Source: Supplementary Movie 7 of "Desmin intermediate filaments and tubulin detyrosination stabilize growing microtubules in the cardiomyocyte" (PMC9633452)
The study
The authors use isolated adult rat ventricular cardiomyocytes in culture to ask how the intermediate filament protein desmin, and the removal or restoration of the terminal tyrosine on alpha-tubulin, affect microtubule growth and shrinkage.

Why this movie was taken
It shows the TTL condition (label "TTL"). Adenovirus delivers tubulin tyrosine ligase, the enzyme that puts the tyrosine back, together with EB3-GFP; cells were imaged after 48 h. The paper compares it with a null virus and with a catalytically dead TTL (E331Q), which are not shown in this file. EB3-GFP marks the plus-ends of growing microtubules (bright spots) and also faintly labels the protein-rich Z-disk region of the sarcomeres (fainter bands). Single panel, one colour channel displayed in a blue-to-white scale; Airyscan confocal, 1 frame per second for 4 min; clock in min:s. Scale bar 2 µm.

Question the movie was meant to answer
When TTL is overexpressed, how do growing microtubule ends behave over time, and where do they do so relative to the Z-disks?

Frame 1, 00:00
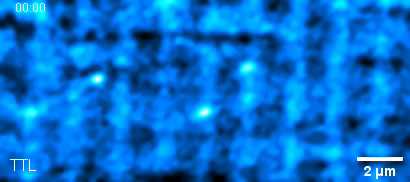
This is the interior of a resting heart muscle cell, where microtubules grow through a lattice of contractile sarcomeres. Faint EB3-GFP bands mark Z-disks about 1.9 µm apart, a normal sarcomere length, so the cell's long axis runs across the bands. The dark gaps between them are probably mitochondria or other organelles that exclude the probe.

Microtubules lengthen by adding GTP-tubulin at their plus-ends. EB3 binds the young cap and leaves as the lattice matures, so a bright spot reports growth, and its loss means a pause or the start of shrinkage. In cardiomyocytes, detyrosinated microtubules are known to associate with desmin (PMC7612144), which surrounds the Z-disks, and this is thought to stabilise them. TTL restores the tyrosine and should weaken that link; the movie probes whether ends then grow, pause or shrink differently near Z-disks.

At the start only a few ends carry strong EB3 caps. One lies between two Z-disks, while two others sit on or beside Z-disk bands; weaker spots on bands could be ends or just dense Z-disk label. Direction and speed cannot be read from one frame, nor any TTL effect without the controls.

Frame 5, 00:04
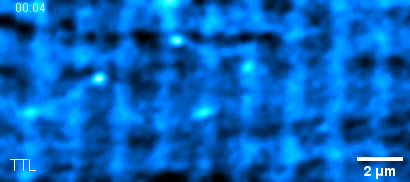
A microtubule end gains an EB3 cap over these seconds, so it is probably starting or resuming growth. It was barely visible at first, stands out by 00:02 and is strong by 00:04, just beside a Z-disk. A faint line runs from it toward the next Z-disk and may be its lattice; if so, this is probably a rescue or restart rather than a new microtubule, although an end rising into focus would look similar.

The other ends hardly advance. The one between Z-disks keeps its cap but shifts less than about 0.1 µm, so it is growing very slowly or moving partly out of plane. This qualifies the earlier note: a bright spot need not mean fast elongation. Meanwhile the end beside a Z-disk and the spot on the next Z-disk dim in place, and a weaker spot on that band fades toward band level. If these are ends, they are probably losing caps as growth slows; no shrinkage is visible. Bleaching alone cannot explain this while another cap brightens.

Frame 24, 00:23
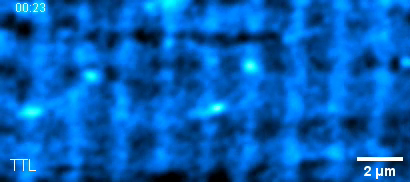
Two microtubules grow here, in opposite directions along the cell, and meet Z-disks with different outcomes. The end that gained its cap by 00:04 advances about 0.3 µm onto the adjacent Z-disk by about 00:14, stays there and fades almost to band level by 00:23. It has probably paused or begun to shrink, though leaving focus would look similar. The other crosses a Z-disk, advancing about 0.6 µm, mostly after 00:10, with a comet-like EB3 tail behind it. A Z-disk is therefore not an absolute barrier; without the controls, TTL cannot be credited for this passage.

The spot on the next Z-disk and the end near the leftmost band brighten again almost in place. I would soften the earlier cap-loss reading: several spots share a dip near 00:10, suggesting a brief focus change. The end between Z-disks shifts about 0.35 µm, perhaps by slow growth or filament bending. A further capped end appears at the field edge around 00:10–00:14.

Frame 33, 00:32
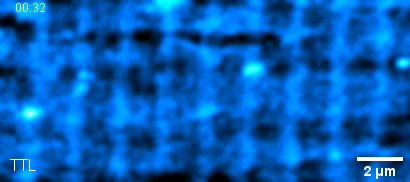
The microtubule that crossed a Z-disk stops just beyond it and loses its EB3 cap. Its tip gains little up to 00:26, dims sharply by 00:28–00:29, and by 00:32 only a weak patch remains over the Z-disk itself. Growth has probably ended in a pause or catastrophe; the patch lying behind the former tip hints at shrinkage, but EB3 does not reliably show a bare, shortening lattice. Passing a Z-disk therefore did not secure continued growth.

The end between Z-disks moves about 0.35 µm to the neighbouring Z-disk while fading. A faint line had run from it to that same disk; if this is its own lattice, the end is moving back over it, so a slow retreat or bending fits better than growth. A second weak spot appears nearer the disk at 00:32, too late to tell whether it is a new growing end.

Not all caps are lost: the leftmost end and the one on a farther Z-disk stay strong with little net advance, and the field-edge end brightens as it comes into view. Bleaching or a field-wide focus change therefore cannot explain the selective losses, though local tilting could.

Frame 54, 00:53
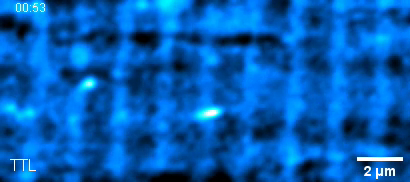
A microtubule that had lost its cap is rescued at the Z-disk it had crossed. Its weak EB3 patch retreats about 0.3 µm to the near side of that Z-disk by 00:39, brightens from 00:42, then advances about 0.5 µm across it again as a strong comet by 00:53. This supports the earlier hint of shrinkage and suggests a short retreat followed by regrowth, though a second microtubule on the same track could look alike. Tyrosinated lattice thus does not preclude rescue beside a Z-disk, if TTL worked in this cell.

At the left-hand Z-disk, the newer weak spot gains a cap and grows about 0.3 µm into the sarcomere, while the faded end beside it disappears by about 00:36. The two lie about 0.5 µm apart across the cell's long axis, so this is probably a second microtubule rather than rescue of the first.

Two other ends grow off their Z-disks. The one held on the farther disk stretches into the next sarcomere, its front gaining about 0.7 µm by 00:46 as its EB3 fades. The leftmost end, growing the opposite way, advances about 0.45 µm across its disk by 00:47, then its signal dims and resolves into two spots. The field-edge end loses its cap mid-sarcomere, so cap loss is not confined to Z-disks.

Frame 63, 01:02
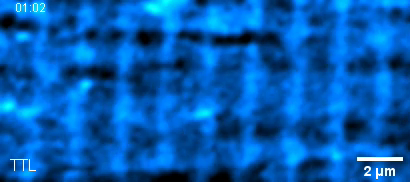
Both microtubules that had just been growing lose most of their EB3 caps, so this renewed growth was brief. The comet that had recrossed its Z-disk fades, mostly by 00:58, and its signal draws back about 0.3 µm to the Z-disk's near side by 01:02, much as before. This probably reflects another switch to pausing or short retreat, though loss of EB3 from the front of the comet could itself shift the remaining signal backwards.

The left-hand end follows a similar course: it is nearly bare by 00:58, its remnant about 0.25 µm back, then a weak cap returns slightly farther forward by 01:02. It may be restarting without a long shortening phase.

Elsewhere growth continues. A new cap emerges from about 00:54 and creeps about 0.25 µm away from the nearby Z-disk, while an end at the field's upper edge advances about 0.5 µm toward one. These gains argue against bleaching or a uniform focus loss, although local tilt remains possible. Whether such short, interrupted growth reflects TTL needs the controls.

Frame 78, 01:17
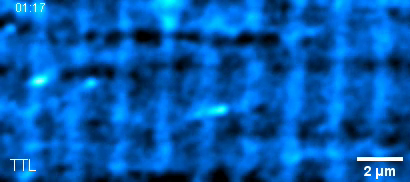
The microtubule that twice lost its cap near the same Z-disk is growing again, and this bout is sustained. Its EB3 cap strengthens on the Z-disk by 01:07, then advances to about 0.6 µm beyond it by 01:17, gaining roughly 0.7 µm in 15 s with a lengthening tail. The tail probably marks lattice that has not yet matured. Repeated restarts here fit a local rescue site, but one track cannot show that the Z-disk causes them. The earlier reading that rescue gave only brief growth holds for the previous bout, not this one.

Near the leftmost Z-disk, another end gains a cap from about 01:07 and advances about 0.3 µm onto that disk. The left-hand regrown end gains only about 0.2 µm, dimming near 01:14 before recovering, perhaps a hesitation or a slight tilt.

Meanwhile, the two leftmost spots fade by 01:10, and the upper-edge end reaches its Z-disk, where its signal weakens into the band. Growth and cap loss thus remain independent among neighbours.

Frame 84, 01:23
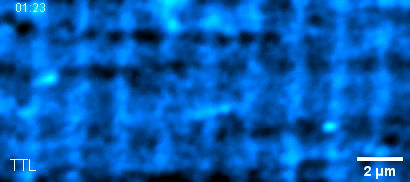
The microtubule whose third growth bout looked sustained now stalls in mid-sarcomere. Its tip gains only about 0.15 µm while EB3 fades from both cap and tail, leaving a faint streak by 01:23. Growth has probably slowed towards a pause as the older lattice matures and little new cap is added; no retreat is visible yet. Crossing the Z-disk again secured only a limited run.

The left-hand regrown end also loses its cap, dimming almost in place from 01:20 and nearly bare by 01:22, so its recovery after 01:14 was brief. By contrast, the end that had reached the leftmost Z-disk advances about 0.35 µm, its tip clearing the far side with its cap dimmer but intact.

Another microtubule end gains EB3 beside a right-hand Z-disk, emerging around 01:19, bright by 01:21 and creeping about 0.2 µm towards the band. This fits growth onset or rescue near a Z-disk, but surrounding texture also shifts, so some gains and losses may reflect focus drift.

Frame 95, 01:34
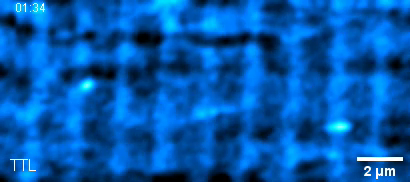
A microtubule end pushes through a Z-disk while gaining EB3. The right-hand end that had recently gained its cap brightens and elongates, its centre advancing about 0.5 µm across the band and its front emerging on the far side by 01:34. This slow, continuing growth makes focus drift alone a poor explanation for its appearance.

The end just past the leftmost Z-disk instead stalls and loses its cap almost in place, mostly from 01:27 to 01:30. At the next Z-disk the left-hand track regains EB3: a spot reappears beside the disk, about 0.35 µm behind where the cap was lost, brightens from about 01:27 and creeps about 0.2 µm into the sarcomere. That fits a short retreat and rescue near the disk, or a second microtubule sharing the path.

The mid-sarcomere microtubule loses its tip spot by 01:30, leaving a weak patch at the Z-disk it crossed. A faint line still reaches its former tip, perhaps surviving lattice. That favours a pause over full retreat, and suggests its earlier backward shifts may partly have been EB3 loss from the front. The sarcomere texture softens briefly near 01:30, so focus may deepen both losses.

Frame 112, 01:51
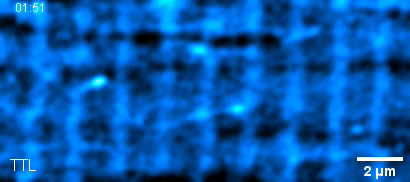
A microtubule that seemed stalled regains its EB3 cap slightly ahead of where it lost it. A spot returns about 0.3 µm beyond the former mid-sarcomere tip from about 01:37, brightens by 01:48 and creeps about 0.25 µm forward by 01:51. This favours a pause, or very slow growth with little cap, on surviving lattice rather than long shrinkage and regrowth. The weaker patch at the Z-disk coexists with the tip, so some earlier "retreats" to that disk may have been this separate signal, perhaps a second end.

The left-hand end grows steadily, advancing about 0.5 µm into the sarcomere with its tail trailing back to the Z-disk. The right-hand end also clears its Z-disk, but its label splits by 01:40: one part fades on the band while the front moves about 0.5 µm on and dims by 01:48. Residual EB3 or two bundled ends could explain the split.

Another cap brightens from about 01:45 just short of a Z-disk, showing that a growing end can gain EB3 before reaching the disk.

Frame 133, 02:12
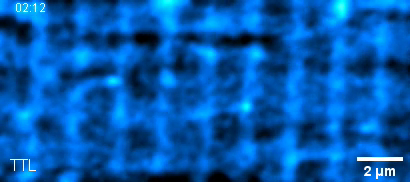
Three microtubules here grow up to a Z-disk and slow or change there, without all losing their caps. The mid-sarcomere end keeps growing slowly, advancing about 0.35 µm to the near edge of the next Z-disk by about 02:05, then holds position with a strong EB3 cap to 02:12. Its tip is probably turning over GTP-tubulin with little net gain, or is held up at the band. The faint line behind it supports the surviving lattice inferred earlier.

The end that gained EB3 just short of a Z-disk moves about 0.4 µm onto it by 02:02, then fades in place, consistent with a pause. The left-hand end grows most steadily, about 0.6 µm in 21 s; its cap dims by 02:08 but recovers as it meets its Z-disk.

A right-hand end loses EB3 around 01:58–02:02, regains it almost in place and then creeps about 0.25 µm toward the next Z-disk; other caps dip with it, so focus may contribute. Further right, another end grows obliquely about 0.7 µm toward a Z-disk, where a separate bright spot appears, then its streak fades by 02:12.

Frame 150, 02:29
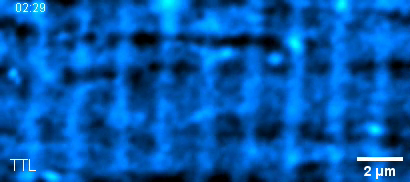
Two neighbouring microtubules grow through Z-disks into the next sarcomere, while two others held at Z-disks lose their EB3 caps. The growing pair lie on nearly the same track and point the same way, each advancing about 0.8 µm in 17 s. The trailing one is probably the end that had faded on its Z-disk: the cap recovers at that spot and moves off the far side, so that stop was a pause. The leading one slows after about 02:23 and its tail contracts to a compact spot, probably as growth slows or the tip tilts out of plane. A third end, at the lower edge, grows about as far in the opposite direction.

The mid-sarcomere end loses its cap between 02:15 and 02:20 after roughly 10 s at its Z-disk. The left-hand end reaches its Z-disk, waits there, then loses its cap between 02:20 and 02:23. Faint lines still run to both former tips, favouring pause over immediate long shrinkage, although EB3 labels old lattice weakly.

By 02:26–02:29, caps strengthen at two right-hand Z-disks and near the left edge; one of them had dimly grown about 0.5 µm to reach its disk. Those gains make bleaching an unlikely cause of the losses. Z-disks thus accompany passage, stalling and cap gain alike.

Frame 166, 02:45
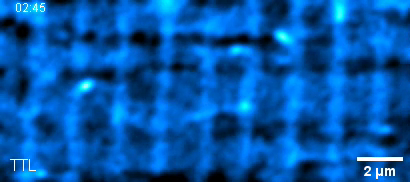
A microtubule end held at a Z-disk regains its EB3 cap, which strengthens the case for pausing. The former mid-sarcomere end, nearly bare since 02:20, shows EB3 again where it stopped, strong by 02:40 but with no clear advance by 02:45. Its lattice probably survived about 20 s with little cap, though another end arriving there would look similar.

One right-hand end that gained a cap on a Z-disk now grows off it, peaking in brightness near 02:37 and advancing about 0.55 µm into the sarcomere. Another elongates about 0.3 µm along a Z-disk at the upper edge, so not all growth follows the cell's long axis.

Of the neighbouring pair, the trailing end gains about 0.5 µm, while the leader creeps toward its Z-disk and fades before clearly crossing. The left-edge cap disappears by 02:40, and the far-right end dims while crossing its band. A new cap emerges beyond a left-hand Z-disk from 02:42, on an earlier faint line: perhaps regrowth of a shortened microtubule, or a second one sharing its track.

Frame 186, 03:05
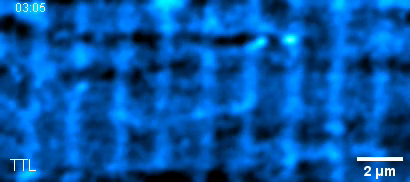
A growing microtubule slows at a Z-disk, then passes through it with its EB3 cap intact. This trailing end of the earlier pair advances onto the band by 02:52, gains little until about 02:58, and has moved into the next sarcomere by 03:05, about 0.9 µm in all. The delay could be mechanical drag or attachment at the band; neither is visible.

Its partner, the leader, regains a cap by 02:48 and creeps about 0.3 µm onto the next Z-disk, but loses it there by 03:02. The end that had resumed at its Z-disk shifts about 0.3 µm, partly along the band, then fades; a faint line still curves onto the band, favouring a pause.

Some caps are lost within the sarcomere too. The left-hand end gains about 0.35 µm, then fades with its tail by 03:02, possibly shrinking or leaving focus. The oblique right-hand end fades by 02:55; from 02:58 a cap brightens near its base, beside the Z-disk. This could be shrinkage and rescue, or a second microtubule, since shortening was not seen directly.

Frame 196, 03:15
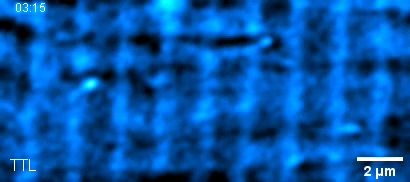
Two microtubules grow off Z-disks into the adjoining sarcomeres, while a neighbouring end loses its cap. On the right, the EB3 patch on a Z-disk dims until about 03:08, then stretches away from the band. By 03:15 it has become a streak whose front lies about 0.6 µm farther on, probably a growing plus-end trailing young lattice. The left-hand end starts weak beside its Z-disk and brightens steadily while advancing about 0.4 µm, its tail still pointing back to the disk. Both fit growth resuming at or beside a Z-disk, but neither shows whether the disk triggers it.

The sarcomere texture softens across the field near 03:08–03:09 and then sharpens, so dimming that recovers is partly a focus effect. In the upper right, one end on a Z-disk loses its cap nearly in place by 03:10 and does not regain it when focus returns, so it has probably paused or begun to shrink. The obliquely growing end behind it gains only about 0.3 µm; its cap dims and partly recovers.

The faint line leading to the end that had stalled at its Z-disk also disappears by about 03:10. That leaves its earlier pause unresolved: the lattice may have shortened or left focus.

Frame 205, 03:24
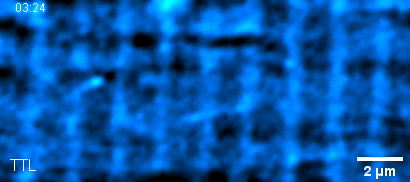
A microtubule end gains and loses an EB3 cap at a right-hand Z-disk within about 8 s, almost without advancing. A faint streak reaching the disk brightens into a compact cap by 03:18, stays strong to 03:22, then drops sharply by 03:24, having moved only about 0.1 µm. This fits an aborted restart or growth held up at the disk, though an end tilting through focus would look similar.

Two other ends stop within sarcomeres. The streak that had grown off its Z-disk barely advances and fades steadily from 03:18, so that run was short. The oblique upper-right end brightens briefly, then disappears by 03:24, in pause, shrinkage or leaving focus. The left-hand end gains about 0.25 µm, brightening to 03:19 and then losing over a third of its EB3 as its advance slows. A weaker end meanwhile grows about 0.4 µm off a left-central Z-disk in the opposite direction.

In the centre, an oblique faint line nearly 3 µm long appears from about 03:21. Growth at the speeds seen here could not build it so fast, so existing lattice probably came into focus. Disappearing lines are therefore weak evidence of shrinkage.

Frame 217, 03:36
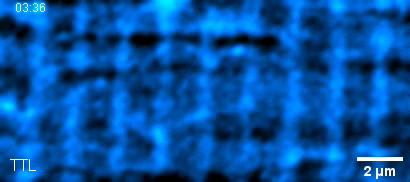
Microtubule ends start and stop independently here, and the end that had grown most steadily on the left comes to a halt. After losing about half its peak EB3 by 03:27, it keeps a modest cap, gains about 0.2 µm and stops just short of the next Z-disk from about 03:33, dimming a little more by 03:36. Weak EB3 still marks the tip, so addition of GTP-tubulin has slowed and the end is probably pausing; neither catastrophe nor retreat is visible.

Two other ends gain EB3. One appears on a lower central Z-disk from about 03:28, strengthens by 03:32 and shifts only about 0.15 µm along the band, so it may be restarting or held there. Another brightens in place within a sarcomere at 03:34–03:36, so caps do not appear only at Z-disks; focus entry is possible for both. At the left edge, an end comes into view and advances about 0.25 µm toward a Z-disk.

The long oblique line shortens to a patch beside a Z-disk without a moving tip, supporting the reading that focus reveals or hides existing lattice.

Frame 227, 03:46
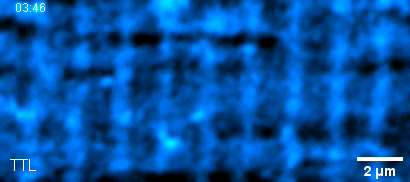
The microtubule held on the lower central Z-disk breaks into clear growth. Its EB3 cap strengthens to a peak near 03:43–03:44 while moving about 0.7 µm obliquely off the disk, and a tail still reaches back to the band at 03:46. This favours a restart over an end merely entering focus, though nothing shows whether the disk helped or hindered it.

The end that had brightened within the upper sarcomere was also growing: it advances about 0.5 µm onto the next Z-disk. It dims slightly there by 03:46, but the sarcomere texture changes across the field at that moment, so a focus shift explains the dimming as well as slowing would.

The end stopped just short of a left-hand Z-disk keeps its modest cap and gains about another 0.3 µm, so its halt was a pause.

The patch left from the long oblique line condenses into a bright spot by 03:39–03:43, nearly in place, then dims with the same focus shift. It may therefore include a microtubule end attempting to restart, rather than only lattice passing through focus.

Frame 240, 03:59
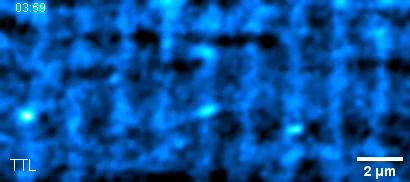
Three microtubules now grow onto or across Z-disks with strengthening EB3 caps, while the recent restart in the lower centre fails. The patch left from the long oblique line, if it is the same structure, advances about 0.4 µm onto its Z-disk with a short trailing tail. That shows a microtubule end was restarting there and was not just lattice passing through focus. A right-hand end gains a cap by 03:50 and creeps about 0.3 µm over its Z-disk. The left-edge end gains about 0.3 µm to reach its Z-disk by about 03:54, then stays put while becoming the brightest cap, so it may be held at the disk or growing partly out of plane. Another cap appears on a central Z-disk from 03:50.

The lower central end gains only about 0.2 µm before fading within the sarcomere by 03:55, so its breakout was short. The left-hand end advances about 0.3 µm to the near edge of its Z-disk with its weak cap largely unchanged, slow growth rather than a new stop.

To the end, growth remains slow and independent, with Z-disks as frequent but not exclusive sites of change. Assigning this to TTL needs the controls.

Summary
In this heart muscle cell, microtubules lengthen by adding GTP-tubulin at plus-ends. EB3 binds the young cap and falls away as the lattice matures, so each microtubule shows growth only while capped. Few ends were capped at once, and they switched independently.

Near one central Z-disk, an end crossed by 00:23, lost its cap by 00:32 and crossed again by 00:53. It faded by 01:02, then ran about 0.7 µm by 01:17 before stalling in mid-sarcomere. EB3 returned about 0.3 µm beyond that point from 01:37, favouring a pause or very slow growth on surviving lattice. The end reached the next Z-disk by about 02:05 and lost its cap by 02:20.

Another end dimmed on a Z-disk near 02:08, recovered there and grew on through the next disk by 03:05; with its neighbour it advanced about 0.8 µm by 02:29. Growth continued in both directions along the cell. Late restarts either failed within the sarcomere (03:55) or reached Z-disks (03:59). Signal elsewhere kept returning, so bleaching cannot explain the individual losses; brief focus shifts (near 01:30, 03:08 and 03:46) deepen some.

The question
The movie answers this partly. With TTL delivered, moving caps advanced slowly, typically about 0.03 µm/s, in bouts often under 1 µm, broken by dimming, cap loss and regain; a few ends gained over 1.5 µm with interruptions. Many starts, stalls and cap losses occurred on or beside Z-disks (00:42–00:53, 02:02–02:23, 03:18–03:24, 03:59). Z-disks were not absolute barriers: ends crossed them at 00:23, 00:47, 01:17, 02:29 and 03:05. Ends also stalled or lost caps inside sarcomeres (01:23, 03:55).

In the companion movie of the catalytically dead E331Q enzyme, more ends were capped at once, moving caps averaged nearer 0.06 µm/s, and several ran 3–4 µm across successive Z-disks. This points to slower, more interrupted growth with active TTL, but it compares one cell with one cell and lacks the null virus.

EB3 shows growth well but shrinkage poorly, and ends can leave focus, so pause and catastrophe are often indistinguishable. Z-disk preference would need counting against the area Z-disks occupy.

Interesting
1. Growth kept returning to the same few tracks: caps lie near the same left-hand path at 00:00, 01:02, 01:51 and 03:15, and near the same central Z-disk at 00:00, 00:45, 01:02 and 03:59. The recurrence is clear. It could mean a surviving lattice seed, or several microtubules guided along one bundle; two neighbouring ends seen together near the left-hand path at 00:32 favour the latter there. Labelling whole microtubules alongside EB3 would separate these.

2. Some caps stayed bright with little advance, for about 10 s at a Z-disk before 02:15. GTP-tubulin may turn over there without net growth, or the end may be held mechanically; I am moderately sure, since out-of-plane growth remains possible. Fast volumetric imaging, with and without desmin, would test this.

3. Some ends grew obliquely or along a Z-disk (02:12, 02:45, 03:46). Desmin or membranes might redirect them, but organelles could simply deflect them; I have low confidence. Co-imaging desmin, mitochondria and T-tubules while measuring growth angles would help.

